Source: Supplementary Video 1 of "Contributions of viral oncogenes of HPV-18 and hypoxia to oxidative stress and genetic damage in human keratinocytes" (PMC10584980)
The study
The authors use HaCaT cells, a spontaneously immortalized human keratinocyte line, either parental or transduced with the three HPV-18 viral oncogenes E5, E6 and E7. They compare the two in normoxia and in hypoxia, asking about oxidative stress, DNA damage and nuclear structure.

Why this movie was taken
It follows live HaCaT E5/E6/E7-18 cells while they are cultured under a thin glass coverslip, which restricts oxygen supply and is the authors' way of inducing hypoxia. A companion movie shows parental HaCaT cells treated the same way. Imaging is label-free quantitative phase microscopy (Nanolive 3D Cell Explorer-Fluo), with no fluorescent marker: grey level reports refractive index, which the authors convert to dry mass density; brighter means higher. Single panel, 512 by 512 pixels, one image every 10 min for about 24 h (143 frames). No clock or scale bar is printed. It is not stated whether the frames are a single optical slice or a projection.

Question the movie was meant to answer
Does the appearance of the cells, and of their nuclei in particular, change during 24 h under the coverslip, and if so how and when?

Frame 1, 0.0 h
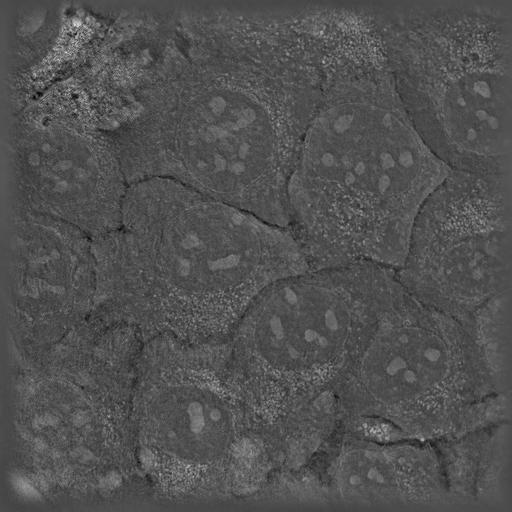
These HaCaT E5/E6/E7-18 keratinocytes form a nearly continuous epithelial sheet, flat cells meeting along narrow, low-index boundaries. Contrast comes from dry mass, so protein- and RNA-rich nucleoli stand out within each large, round nucleus. In most nuclei several separate nucleoli lie in smooth, even nucleoplasm inside a faint, continuous rim, the nuclear envelope. That is the look of interphase nuclei, with nucleoli large enough to suggest active ribosome production. Dense granules gather beside the nuclei, probably lipid droplets, lysosomes and mitochondria, which cannot be told apart without labels.

From other work, E6 promotes p53 degradation, E7 inactivates Rb and E5 enhances growth-factor signalling, so these cells keep cycling and respond abnormally to damage. Under the coverslip, their own respiration should draw down oxygen faster than diffusion replaces it. Hypoxia normally stabilises HIF, shifts metabolism toward glycolysis and suppresses costly ribosome synthesis; the test is whether nuclei and nucleoli change over 24 h. Nutrient loss and acidification could contribute too.

At the start most cells look intact: spread, with well-defined nuclei and no evident condensation or blebbing. One exception, at a corner of the sheet, has dense, coarsely granular cytoplasm with dark vacuole-like spots, and may already be stressed or dying.

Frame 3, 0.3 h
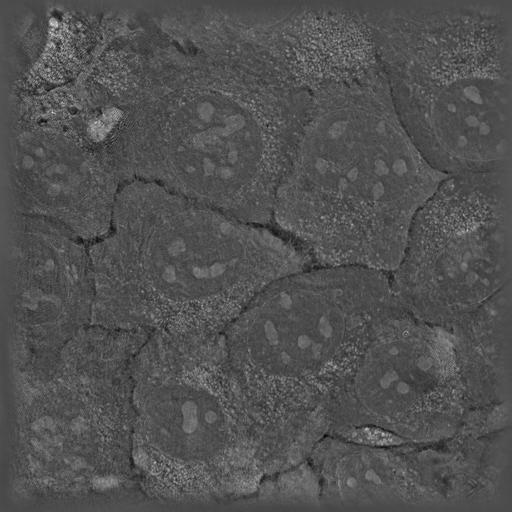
The keratinocytes are starting to separate slightly along some contacts, while their nuclei keep an interphase look. The low-index clefts around the central cells broaden over the two steps, most clearly where three cells meet. Mild actomyosin contraction or loosening of cadherin contacts could do this, but so could a small change in focal plane. Twenty minutes is early for a HIF-driven transcriptional response to show in cell shape, so handling or a quick metabolic effect is at least as plausible.

Nucleoli remain multiple and distinct. In the large nucleus of the cell above the central one, neighbouring nucleoli now read as a continuous row, either through fusion of these liquid-like bodies or because a connecting part has come into focus. The central cell's own elongated, bar-shaped nucleolus was already there at the start.

The granular corner cell keeps its vacuoles, and its dense area contracts. A compact, very dense body appears at its edge at 0.3 h, possibly a condensed fragment, which fits the suspected stress or death but could also be debris settling there.

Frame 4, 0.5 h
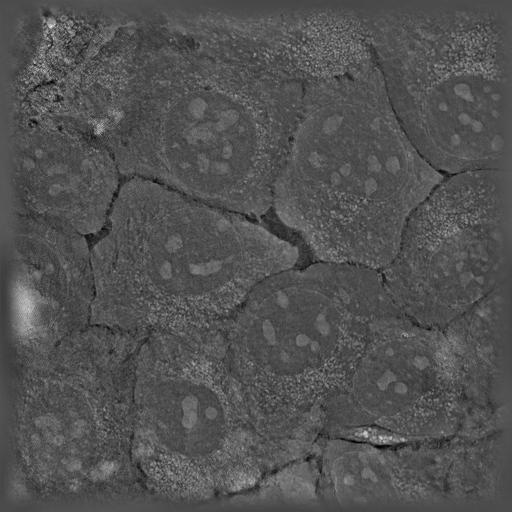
The keratinocytes keep pulling apart at their corners, and the gaps between the central cells are now real openings: where three cells meet, narrow clefts have become broad, smooth-edged spaces. Because other contacts stay narrow and cell edges have shifted locally, a focus change alone no longer explains this, although sharper nuclear rims suggest focus did shift somewhat. Tricellular corners carry concentrated tension, so modest contraction or weakened adhesion would probably open them first. Whether falling oxygen drives it cannot be told here.

Nuclei do not share in this change. They stay large and evenly textured, and their nucleoli keep much the same number and arrangement. The two-lobed nucleolus in the lower cell keeps its waist, with no sign of rounding up into one body.

The dense body beside the granular corner cell has largely gone, so it was probably loose or passing through focus. A larger, blurred dense mass now sits over a cell at the sheet's edge, possibly a rounded, detached cell or debris.

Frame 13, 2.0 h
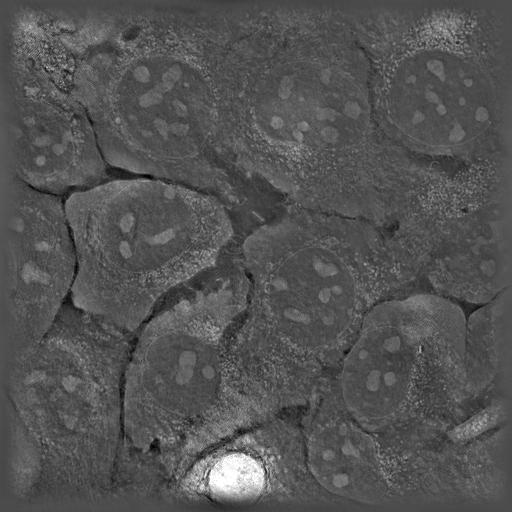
Several keratinocytes are pulling in their margins, so the sheet is remodelling rather than simply drifting. The central cell with the bar-shaped nucleolus first draws its edges into pointed, concave corners, as if still held at adhesions. By 2.0 h those corners have largely gone and its outline is smooth and rounder, with wide gaps around it. Actomyosin tension exceeding adhesion probably explains this. A cell on the other side contracts similarly. The separation is uneven: the boundary between two upper cells becomes hard to trace, and the lower neighbour extends a scalloped, ruffle-like margin into the space, so it remains motile.

Nuclei change position with their cells but keep rounded envelopes and even nucleoplasm. The central cell's bar, the waisted nucleolus and the joined row in the nucleus above all persist, so these elongated shapes are probably real and stable rather than effects of focus. No hypoxic nuclear response is evident yet.

A very dense sphere enters at the sheet's edge, probably a rounded cell. Without visible chromosomes, mitosis cannot be told from death or detachment.

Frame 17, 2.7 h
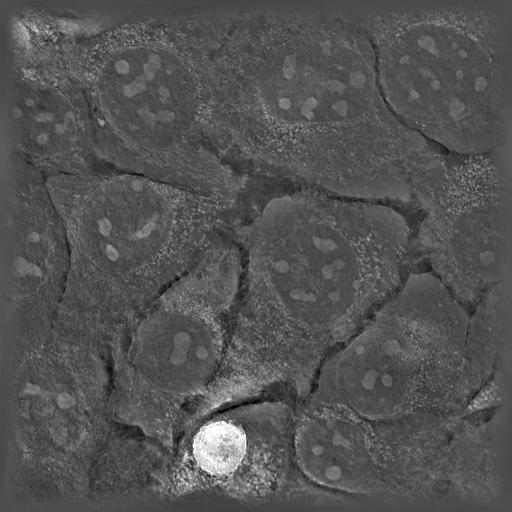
The contraction reverses in some keratinocytes while neighbouring contacts loosen, so the sheet is exchanging space between cells rather than steadily retracting. The rounded central cell flattens: its dense, well-defined margin fades and the gaps around it narrow. The ruffled neighbour below also advances, filling most of its gap within about 20 minutes and leaving a thin cleft, consistent with actin-driven protrusion. Meanwhile the large cell beside them becomes outlined by new or wider clefts, especially where it meets the cell below. Shifting actomyosin tension and adhesion turnover probably explain this; recovery argues against irreversible, oxygen-driven collapse so far.

Nuclei are carried along but stay round and even. The waisted nucleolus persists, so nuclear organisation still shows no hypoxic response.

The dense sphere stays sharply bounded, moves inward beside coarse vesicular cytoplasm and is smaller than neighbouring nuclei. That makes a rounded mitotic cell unlikely; a shrunken dead cell on or inside a neighbour is more plausible, though engulfment is unproven.

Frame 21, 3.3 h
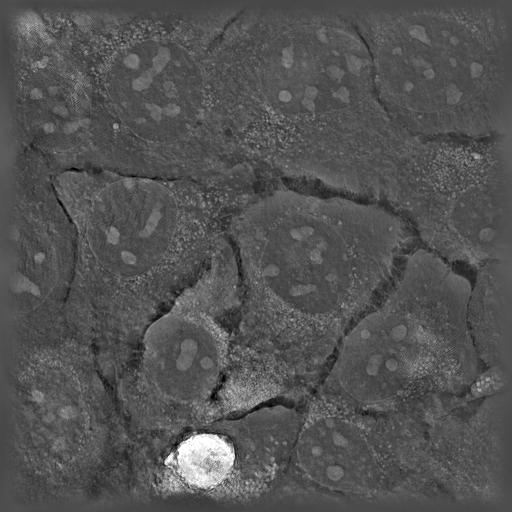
The keratinocyte with the waisted nucleolus now reverses its recent advance. Its margin facing the bar-nucleolus cell pulls back close to the nucleus and leaves a wider cleft, mostly from 3.0 h, while the space at its opposite lower end largely closes. The nucleus sits against the retracted edge and looks slightly narrower, probably squeezed by contracting cortex, though its texture stays even. The waisted nucleolus persists.

The large neighbouring cell separates further along its upper and outer margins. Fine striations cross its clefts, probably retraction fibres or residual junctional tethers, suggesting that membranes peel apart under tension. Its granules shift from beside the nucleus toward the lower cytoplasm, which fits organelle transport or cytoplasmic flow as the cell reshapes. Nucleoli here also remain separate, so shape still changes far more than nuclear organisation.

The dense sphere gains a small, dense side projection by 2.8 h that persists. A bleb or attached fragment would support a dying cell, but engulfment remains unproven.

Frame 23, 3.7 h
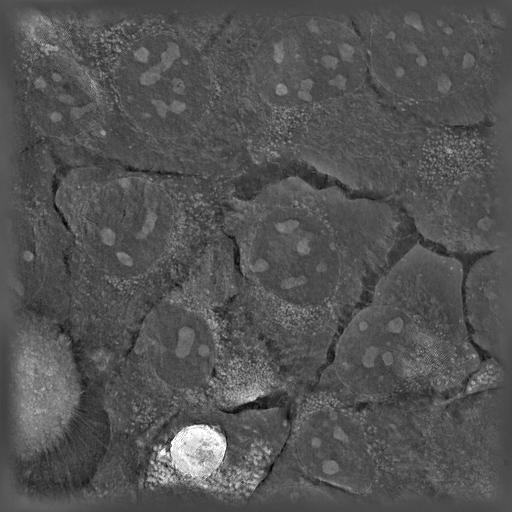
A keratinocyte at the sheet's edge is rounding up, most plausibly to enter mitosis. At 3.3 h it is still flat, with faint nucleoli. By 3.5 h its margin has pulled in, its nuclear rim is lost and its nucleoli are barely visible; by 3.7 h it is a dense, granular dome tethered by fine radiating retraction fibres. In other cells, mitotic entry disassembles nucleoli and envelope while cortical actomyosin and osmotic pressure round the cell. The smooth, unblebbed outline fits this, but no chromosomes are visible and thickening could hide the nucleus, so detachment or early death remains possible until daughters appear.

Neighbours keep exchanging space. The waisted-nucleolus cell closes most of its cleft with the bar-nucleolus cell after 3.5 h, while the large neighbour's upper margin retracts into a scalloped edge. Their nuclei and nucleoli stay intact, so there is still no sheet-wide hypoxic response.

The dense sphere now lies within the outline of a coarsely vesicular cell, making engulfment more plausible, though it could sit on top.

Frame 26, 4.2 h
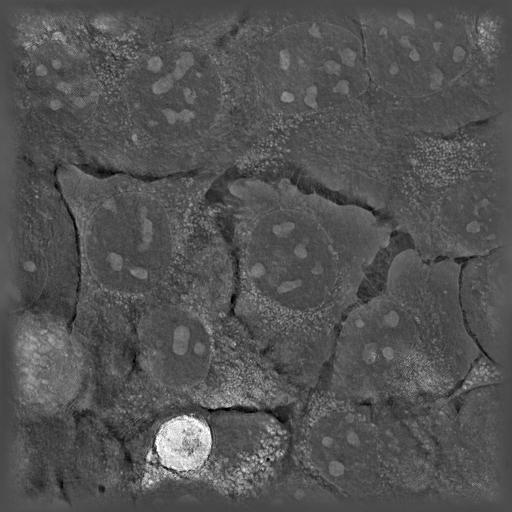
The rounded edge cell stays compact, but neither mitosis nor death is settled. Its retraction fibres persist to 3.8 h, then the exposed lane beneath it fills with flat cytoplasm by 4.0 h as the dome becomes smaller. By 4.2 h its interior looks coarse and cobbled. About 40 minutes after rounding began, division with a daughter respreading is plausible, but I see no cleavage furrow or daughter nuclei. Neighbours invading the gap, or surface blebbing of a dying cell, also fit.

Elsewhere the keratinocytes keep remodelling their margins. The large neighbour pushes a scalloped lamella into its upper cleft, while the cell beside it withdraws its pointed apex between 4.0 and 4.2 h, leaving fibres across a wider gap.

The waisted nucleolus now has straighter sides, perhaps relaxing under surface tension or tilting in focus. Other nuclei remain intact, with distinct nucleoli.

The vesicular cell rounds its free corner and still holds the dense sphere within its outline as both shift, strengthening attachment or engulfment without proving internalisation.

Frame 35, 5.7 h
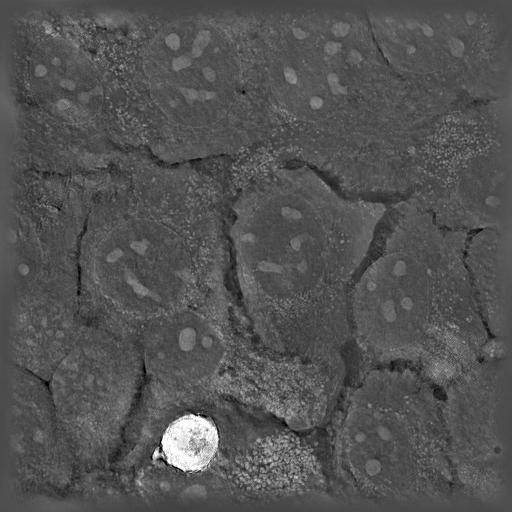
The rounded edge cell has divided, which settles the earlier doubt: it was in mitosis, and neither its coarse interior nor its smaller outline at 4.2 h meant death. It is still one dome at 4.3 h, two adjoining domes by 4.7 h, and from 5.0 h the daughters flatten into the sheet. By 5.7 h the edge daughter holds a cluster of small dense bodies, probably reforming nucleoli, while its sister is still mottled without a clear nuclear rim. Mitosis therefore completes in little over an hour, with no sign yet of an arrest from low oxygen.

The bar-nucleolus cell's nucleus rotates by more than 90 degrees, since its nucleoli turn together while the envelope stays round. Microtubule motors or actin flow coupled to the envelope probably drive this. The waisted nucleolus has become a smooth oval, which favours liquid-like relaxation, though tilt could contribute.

The vesicular cell's granules gather into a compact mass, and nucleoli become visible beside the dense sphere, so a living host is likely.

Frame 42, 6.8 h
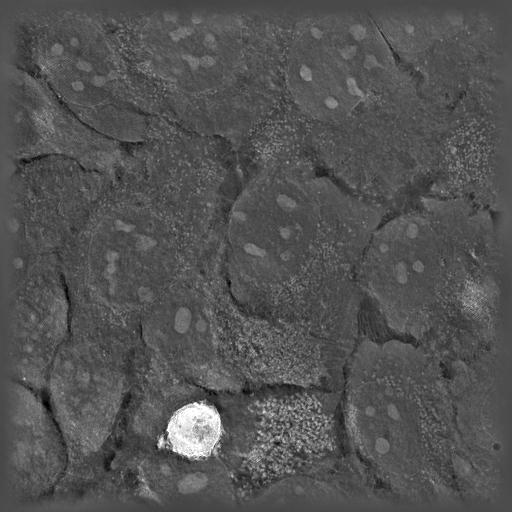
The keratinocytes keep trading space, and the clearest shift is at the contact between the oval-nucleolus cell and the vesicular cell that carries the dense sphere. The oval-nucleolus cell draws in its granule-filled tip between 6.0 and 6.8 h, and the oblique boundary becomes nearly straight. The vesicular cell's granules move up to that boundary and loosen from a compact disc into a broad patch, so their earlier gathering was reversible. Cortical tension and organelle transport or flow probably cause this.

The retracting margins on the far side of these cells leave a wide gap crossed by parallel fibres, while clefts around the central cell narrow.

The bar-nucleolus nucleus turns about another 50 degrees without distortion, while the central nucleus beside it only shifts. Both daughters stay spread, with faint nucleolus-like bodies now visible in the mottled sister. Below the edge daughter, another cell at the field's edge begins to draw in: it is flat with a visible nucleolus at 6.7 h, but by 6.8 h its margin has thickened and its nucleolus is indistinct, either from contraction or from the start of mitotic rounding. Elsewhere nucleoli persist, so at nearly 7 h there is no sheet-wide nuclear response. The sphere's outline roughens slightly, but internalisation remains unproven.

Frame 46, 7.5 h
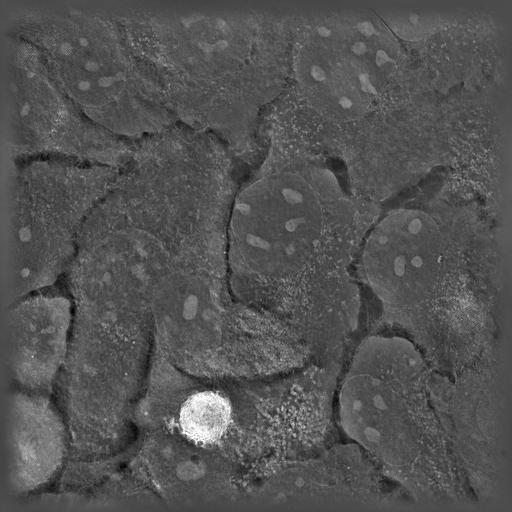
The keratinocyte at the field's edge below the edge daughter rounds up, most plausibly for mitosis. Flat shortly before, it is a dense, smooth dome by 7.0 h with no nucleolus or nuclear rim, and by 7.5 h a compact dense mass lies in its middle, as chromosomes gathering on a spindle would. The field cuts the cell off, so stress contraction cannot be excluded until it divides.

The keratinocyte between the edge cells and the oval-nucleolus cell, probably the mottled daughter, keeps spreading. Its tapered lower end widens into a broad, blunt lobe by 7.5 h, consistent with actin-driven protrusion. The edge daughter instead pulls back from its upper neighbour, opening a triangular gap and gaining clearer nucleoli.

The oval-nucleolus cell's straight contact with the vesicular cell becomes a smooth arc bulging into it, while the vesicular cell's granules disperse downward and toward the sphere. Cortical tension still shifts between neighbours.

The bar-nucleolus nucleus loses contrast from 7.2 h, and its bar can no longer be traced. Other nucleoli remain sharp, so this is local: nuclear tilt, overlapping cytoplasm or early mitotic entry could explain it, and a sheet-wide hypoxic response is unlikely.

The sphere shrinks slightly and its side projection breaks into granules, which fits a degrading corpse without proving engulfment.

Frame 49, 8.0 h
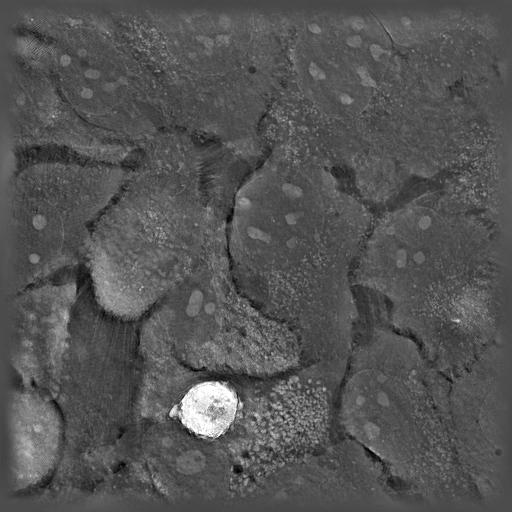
A second keratinocyte is abruptly rounding up, most plausibly to enter mitosis. Its lobe beside the edge cells stays spread through 7.8 h, then withdraws by 8.0 h, leaving a bare lane of parallel retraction fibres, while its body thickens into a dense dome. The faint nucleus looks streaky inside a rim at 7.7 h, blurs by 7.8 h, and is no longer visible in the dome. Chromosome condensation, nucleolar disassembly and envelope breakdown would fit, but thickening could hide an intact nucleus, so stress contraction remains possible until daughters appear.

The lobe is continuous with this faint nucleus, which marks the bar-nucleolus cell, yet a nucleolus of the mottled daughter can still be followed inside it to 7.8 h. The two cells therefore probably overlapped there, and the daughter has been uncovered or pulled aside toward the edge daughter.

The first rounded cell, at the field's edge, stays domed, and the dense mass in its middle is drawn out into a short bar from 7.7 h, as a metaphase plate seen edge-on would be.

Neighbouring nuclei keep distinct nucleoli, arguing against a sheet-wide hypoxic response. The vesicular cell's granules become coarser and more discrete, perhaps swelling vesicles, though focus could contribute. The sphere is slightly larger and its side projection is compact again, weakening my reading of degradation.

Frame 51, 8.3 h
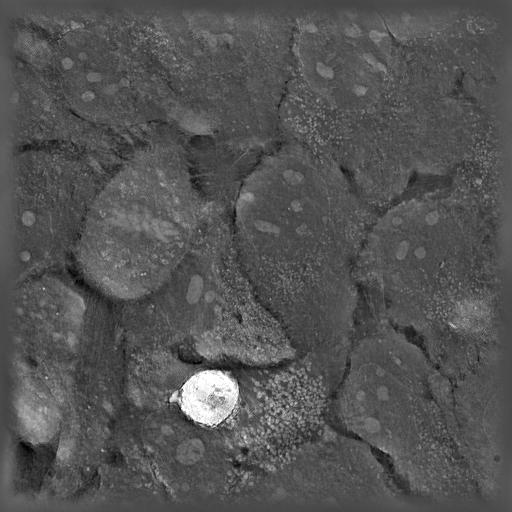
The rounded keratinocyte is in mitosis. It has no visible nuclear rim or round nucleoli, and a broad, ragged bar of dense material now crosses its middle. This is most plausibly chromosomes aligned by spindle microtubules at a late-prometaphase or metaphase plate. The interior is only coarsely mottled at 8.2 h and the bar is clear by 8.3 h, so alignment probably took 20 to 30 minutes from rounding, though focus affects when it becomes visible. This supports mitotic entry over stress contraction, and spindle assembly still works after 8 h under the coverslip.

The other rounded cell, at the field's edge, appears to divide. It is one dome at 8.2 h; by 8.3 h a smaller dense body sits apart from a second dense mass at the very edge, with a wide open gap between them, about 80 minutes after rounding. The sister is mostly out of view, but the preceding central bar makes division more likely than simple contraction.

A neighbour, possibly the mottled daughter, pushes a smooth, rounded margin into the lane of retraction fibres. The oval-nucleolus cell draws its granular end into a point. Interphase nuclei keep their nucleoli.

The sphere looks small and ragged at 8.2 h but smooth again at 8.3 h, so the shrinkage I read at 7.5 h was probably focus, not degradation.

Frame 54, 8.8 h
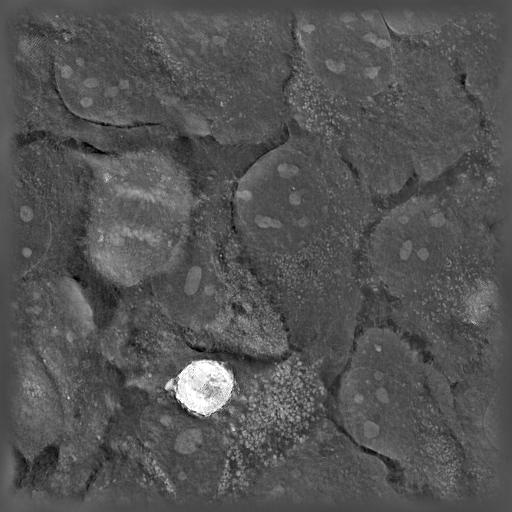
The rounded keratinocyte enters anaphase, confirming that the dense bar was a metaphase plate. The plate holds its position through 8.5 h and looks more compact and comb-edged at 8.7 h. By 8.8 h two parallel bars lie well apart and the cell is less round. Sister chromatids have therefore separated within one 10-minute step, about 50 minutes after rounding. In other cells this requires satisfaction of the spindle checkpoint and APC/C-triggered cohesin cleavage, then pulling by spindle microtubules. I see no obvious bridge or furrow, though small segregation errors would escape this contrast. Under the coverslip, division machinery still works.

Beside the sphere, a cell lobe, probably from the oval-nucleolus cell, ruffles from 8.5 h and spreads across the vacated lane, meeting the edge cells by 8.8 h. Actin-driven protrusion into free space probably explains this. The half-cell left at the field's edge flattens within about 30 minutes and spreads back into the gap, as a daughter re-entering the sheet would. The upper neighbour's margin pulls back to a curved cleft along its nucleus. Interphase nucleoli persist, and the sphere is unchanged.

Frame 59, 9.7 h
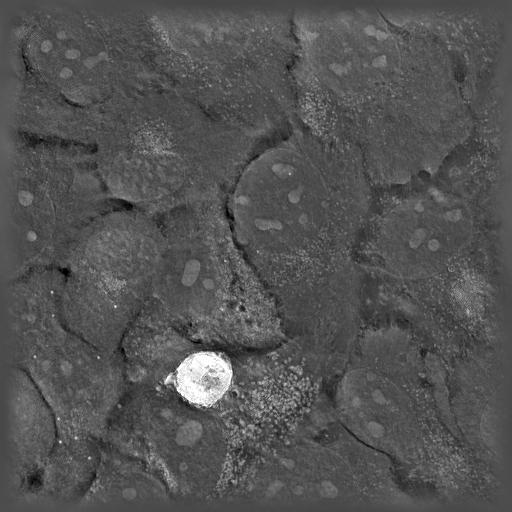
The keratinocyte completes division, and both daughters re-enter the sheet. By 9.0 h they are separate, each with a dense, curved chromatin mass facing the cleft between them, so an actomyosin ring has presumably cleaved the cell within 10 minutes of the separated plates at 8.8 h, though a thin midbody could remain. Flattening is fast, largely done by 9.3 h, as both daughters spread into open lanes and the upper one fills the space toward the central cell. The chromatin expands into large, round, mottled nuclei, consistent with decondensation and envelope reassembly; distinct nucleoli have not clearly returned by 9.7 h. Granules gather on each nucleus's side away from the division plane, probably around the centrosome. Cytokinesis and early nuclear rebuilding therefore still work under the coverslip.

Neighbours yield: the upper cell's nucleus shifts outward, and the lobe beside the sphere gains a sharp cleft against the lower daughter. Tiny dense particles, possibly lipid droplets, appear in the edge cells, but too few to call hypoxic. Interphase nucleoli persist, and the sphere is unchanged.

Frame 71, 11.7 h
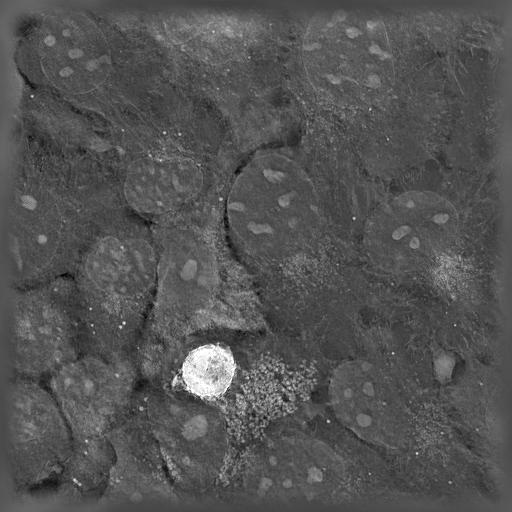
The sheet begins to slow: cells move past their neighbours at only about half their earlier rate by 11.7 h. Oxygen or nutrient limitation could do this, as could crowding as open lanes fill.

The new daughters rebuild their nuclei. Both gain rims by about 10.0 h, and many small, irregular dense bodies sharpen by 11.3 to 11.7 h. Ribosomal RNA transcription probably gathers nucleolar proteins at several chromosomal sites, which in other cells later fuse. The lower daughter's envelope is already notched from 10.0 h, probably from uneven reassembly or cytoskeletal pressure. The visible edge daughter also regains a nucleus with irregular bodies by about 10.9 h. Post-mitotic assembly therefore still proceeds under the coverslip.

Rims and nucleoli also sharpen in undivided neighbours, but their nucleoplasm stays smooth, so focus or thinner cytoplasm is a sufficient explanation.

The lobe beside the sphere merges with the oval-nucleolus cell as the crease between them closes by about 10.7 h. That cell loses its dark vacuole-like spots by 11.0 h and gains oblique striations, probably folds or actin bundles under tension. Beside the right-hand neighbours a small process contracts into a compact dense body next to a gap from about 10.2 h, perhaps a shed fragment. Flat, fibre-streaked cytoplasm now fills much of the wide clefts there.

Tiny dense particles rise from about ten to between 20 and 40 in view, possibly lipid droplets. The sphere is unchanged.

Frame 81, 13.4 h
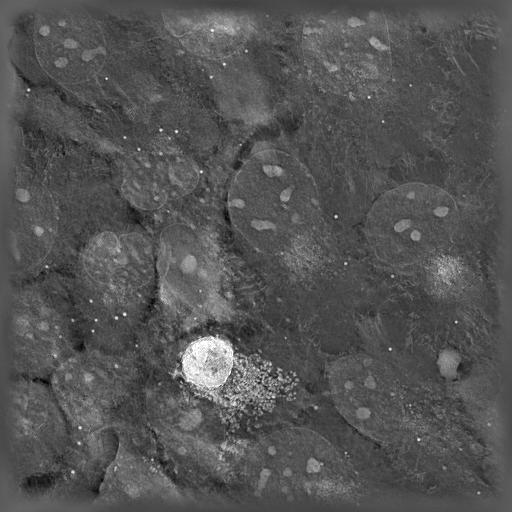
The sheet has almost stopped: by 13.4 h cells slide past one another at roughly a tenth of their early rate. Limited energy or oxygen could cause this, but so could crowding in a closed sheet.

Nuclear indentation now affects more cells. The lower daughter of the 8.8 h division keeps its notch, while the upper daughter, still round at 12.4 h, becomes indented and partitioned by 13.4 h. The oval-nucleolus cell's nucleus shows a crescent-like fold along one side. Uneven cytoskeletal pressure on a soft, recently rebuilt lamina, or loss of nuclear volume leaving slack envelope, could cause this. Low oxygen may contribute, but the large undivided nuclei stay smooth with separate nucleoli, so this is not a sheet-wide response.

The oval-nucleolus cell withdraws its granular point, progressively from 12.2 h, leaving wavy strands, probably retraction fibres or slack membrane. The vesicular cell's granules lose their lower tail by 12.5 h and gather around the sphere's underside. If lysosomal, they would fit corpse processing, but the sphere shows no breakdown. Tiny dense particles keep increasing, to about 55 in view.

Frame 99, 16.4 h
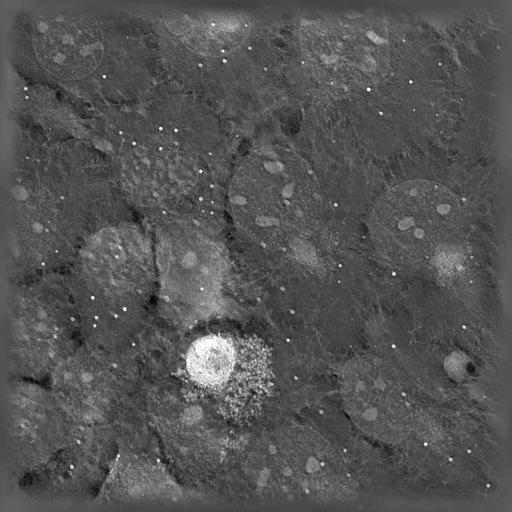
The nuclei of undivided keratinocytes begin to change. In the central, right-hand and lower right cells the nucleoplasm, smooth until about 13.5 h, turns grainy, and in the central nucleus its fine texture rises by about half by 16.4 h. Nucleoli in the same nuclei stay sharp and flat cytoplasm nearby does not coarsen, so focus alone is unlikely. Chromatin reorganising into denser patches is one possible cause; granular cytoplasm above or below the nucleus is another. Nucleoli remain separate, and nothing condenses or fragments.

The sheet stays quiet. Most cells hold their places, and I see no new rounding or division. Limited energy or oxygen could slow motility, but so could crowding.

The vesicular cell still moves its organelles: its granules steadily give up their outward tail and pack into a compact collar around one side of the dense sphere. Microtubule transport toward the cell centre is a likely cause, and lysosome recruitment would fit corpse processing, though the sphere stays intact.

The indentations in both 8.8 h daughters' nuclei last until about 15 h, then become hard to see as their rims fade into a dense mottle. The oval-nucleolus cell's fold persists.

Tiny dense particles reach about 90 in view. If these are lipid droplets, their build-up would fit the triglyceride storage seen in hypoxic cancer cells [PMC5739538].

